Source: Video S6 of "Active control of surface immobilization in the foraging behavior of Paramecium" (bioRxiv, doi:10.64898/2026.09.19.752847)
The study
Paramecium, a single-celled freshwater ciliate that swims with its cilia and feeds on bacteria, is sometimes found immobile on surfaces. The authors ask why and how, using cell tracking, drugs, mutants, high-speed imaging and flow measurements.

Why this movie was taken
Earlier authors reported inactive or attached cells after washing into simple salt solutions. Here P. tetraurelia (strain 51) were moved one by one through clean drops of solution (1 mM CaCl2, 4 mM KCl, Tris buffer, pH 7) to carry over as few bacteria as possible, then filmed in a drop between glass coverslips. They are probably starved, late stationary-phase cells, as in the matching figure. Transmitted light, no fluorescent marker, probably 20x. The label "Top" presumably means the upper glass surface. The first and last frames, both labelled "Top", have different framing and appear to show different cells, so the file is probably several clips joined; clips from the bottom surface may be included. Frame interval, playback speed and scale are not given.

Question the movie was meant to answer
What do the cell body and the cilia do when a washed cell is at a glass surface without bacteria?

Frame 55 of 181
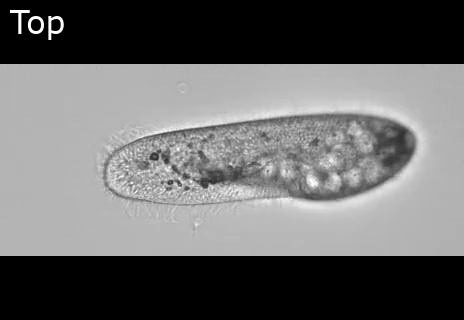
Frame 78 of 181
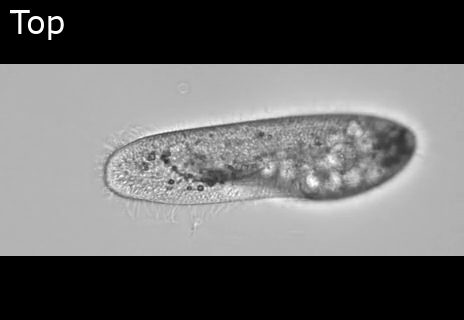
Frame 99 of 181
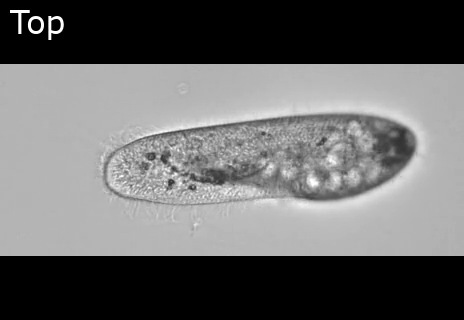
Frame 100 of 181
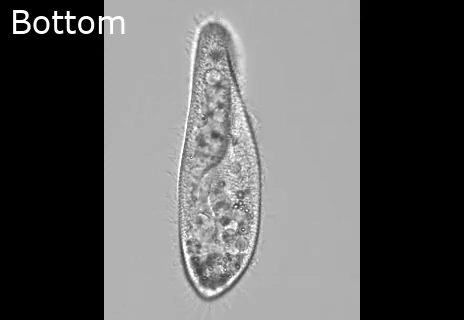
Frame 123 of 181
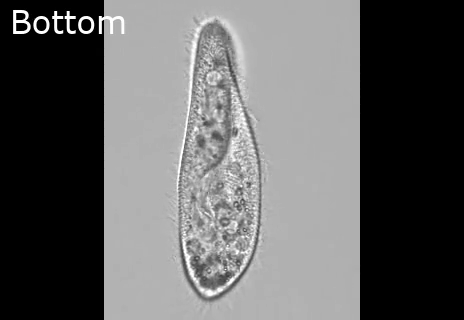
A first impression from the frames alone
The quiet ciliary patch is on different sides in different cells, so contact rather than anatomy may set it. Seen: the second cell's long groove-side anterior cilia keep nearly the same postures while its tip cilia alternate between folded and projecting. In the fourth cell the quiet, separate cilia lie on the opposite anterior flank and the groove side carries waves. Known: local stilling of cilia that touch a surface has been described as thigmotaxis in Paramecium. Inference: if the still patch were fixed by body region it should map to the same flank, so local touch is a good candidate. Defocus and different roll angles could also explain the difference.

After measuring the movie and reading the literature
Still cilia flank the groove side in one cell
In one of four surface-held Paramecium the hair-like cilia on the feeding-groove edge of the flattened front end stay nearly still, as do some on the opposite edge; the paper shows what appears to be this cell in Figure 7D, and how the front end lies may explain the change of side, but neither that nor touch was tested.

A Paramecium held at a glass surface keeps its feeding cilia beating while many swimming cilia stop. The first reader saw still cilia on opposite flanks in two cells and suggested that touch, not body region, decides which cilia stop. The tests this needs (a contact map, identified ciliary rows, a detached cell) cannot be run on these movies.

The stillness itself is real. In the second cell, cilia on the groove-side front edge stay sharp in the time average while the tip flickers. Video S10 holds the same four recordings at a higher frame rate. There, 0.77 of the fringe signal on that edge is static, against 0.20 at the tip and 0.14 where the groove crosses the outline; other band widths give 0.71-0.81. The fourth cell has quiet cilia on the edge away from its groove (0.62). Beating groove flanks of cells 1 and 3 score 0.04 and 0.06. Groove-side stillness is thus seen in 1 of 3 scorable cells.

The 'opposite sides' reading is weaker. The second cell is also partly still on its other front edge (0.56), and the fourth cell's groove side is out of focus. Both cells have the groove on their left, so posture is not reversed.

Some results go against a tidy anatomical account. The flank away from the groove is clearly still in only 2 of 4 cells; cells 3 and 1 score 0.20-0.31 and 0.11 there, within the range of the usable glued controls (0.05-0.39, 2 of 5 clips). The paper describes many dorsal cilia as floating, which could explain this, but I did not test it.

I still favour body region seen at different roll and flattening, at about 60%. In the second cell the static fraction falls from 0.70 to 0.13 along one edge, where the groove reaches the outline. A matching cell in Fig. S3 has a 50 Hz strip from tip to mouth with a separate low-frequency band outside it on that edge. That these are somatic cilia of the groove's lip is inference. Contact stays possible, at about 20%: Fig. 7D's plane is within a cilium's length of the glass. The paper rejects contact because it finds still cilia not touching the surface.

What appears to be this cell, turned upright, is in Fig. 7D, with still cilia on both front edges. The text describes still cilia as dorsal. An earlier review says that in thigmotaxis contacting cilia are immobile and all others quiet except oral cilia.

Verdict: a true detail in one cell, visible in the source figure, whose proposed cause is unsupported. High-speed recording at several depths in more flattened cells, with rows identified and contact mapped, would decide it.

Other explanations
(a) Local contact sets the quiet patch (about 20%). For: contact-stilling is described in ciliates; Fig. 7D's plane is 8 µm from the glass and cilia are about 10 µm long, so tips could touch; the stillest flank is in the most flattened cell. Against: the paper reports immobile cilia not touching the surface, including planes at 16 and 23 µm in Fig. 7C, although the tail cilia at 23 µm never move. No contact measurement in any movie opened.
(b) Defocus and roll decide which edges can be scored (certain to contribute; about 15% that it is the whole difference between cells). For: cell 4's groove side could not be scored. Against: cell 2's boundary lies along one edge, though focus also falls off towards the rear.
(c) Cilia held by debris or a trichocyst (under 10% for the whole patch). For: clump on cell 2; Fig. 7I shows such a case. Against: the 0.77 stretch lies ahead of most of the clump and cilia past it score 0.67.
(d) Aliasing or compression (under 5%). Against: stillness persists in S10 (acquired at 500-700 Hz by the Methods; decoded every sixth frame) beside a flickering tip.

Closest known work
Nearest: the source preprint (opened), apparently the same cell and still cilia in Fig. 7D; it calls still cilia dorsal. Left as new: only that some still cilia lie on the groove-side flank, in one cell.
PMC8208649 (opened at passages): in thigmotaxis cilia in contact are immobilized and all others quiet or quivering except oral cilia. Same pattern, which already allows quiet somatic cilia beside the groove; no flank-by-flank comparison.
PMC6284593 (opened at passages): P. caudatum sliding on glass; little flow between cell and glass, inferred stalling of wall-side cilia, citing Ohmura et al. on Tetrahymena. Supports contact in sliding, not attached, cells.
PMC8964087 (opened at passages): review; passages returned hold no such result.

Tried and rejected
Frame-difference maps alone: low where there are no cilia, so static fraction was used. Cell 4 groove flank (0.40-0.72): band lies over defocused body. S11 whole-image maps and S11 clips 2-4 flanks: static debris, or the line missed the cell. Cell 4 tip is unstable to band width (0.03-0.33). S7: too low in magnification. Beat frequency was not estimated: S6 frame interval unknown, S10 decoded every sixth frame. My first report implied all five S11 cells served as controls and omitted the low dorsal values; both are corrected here.

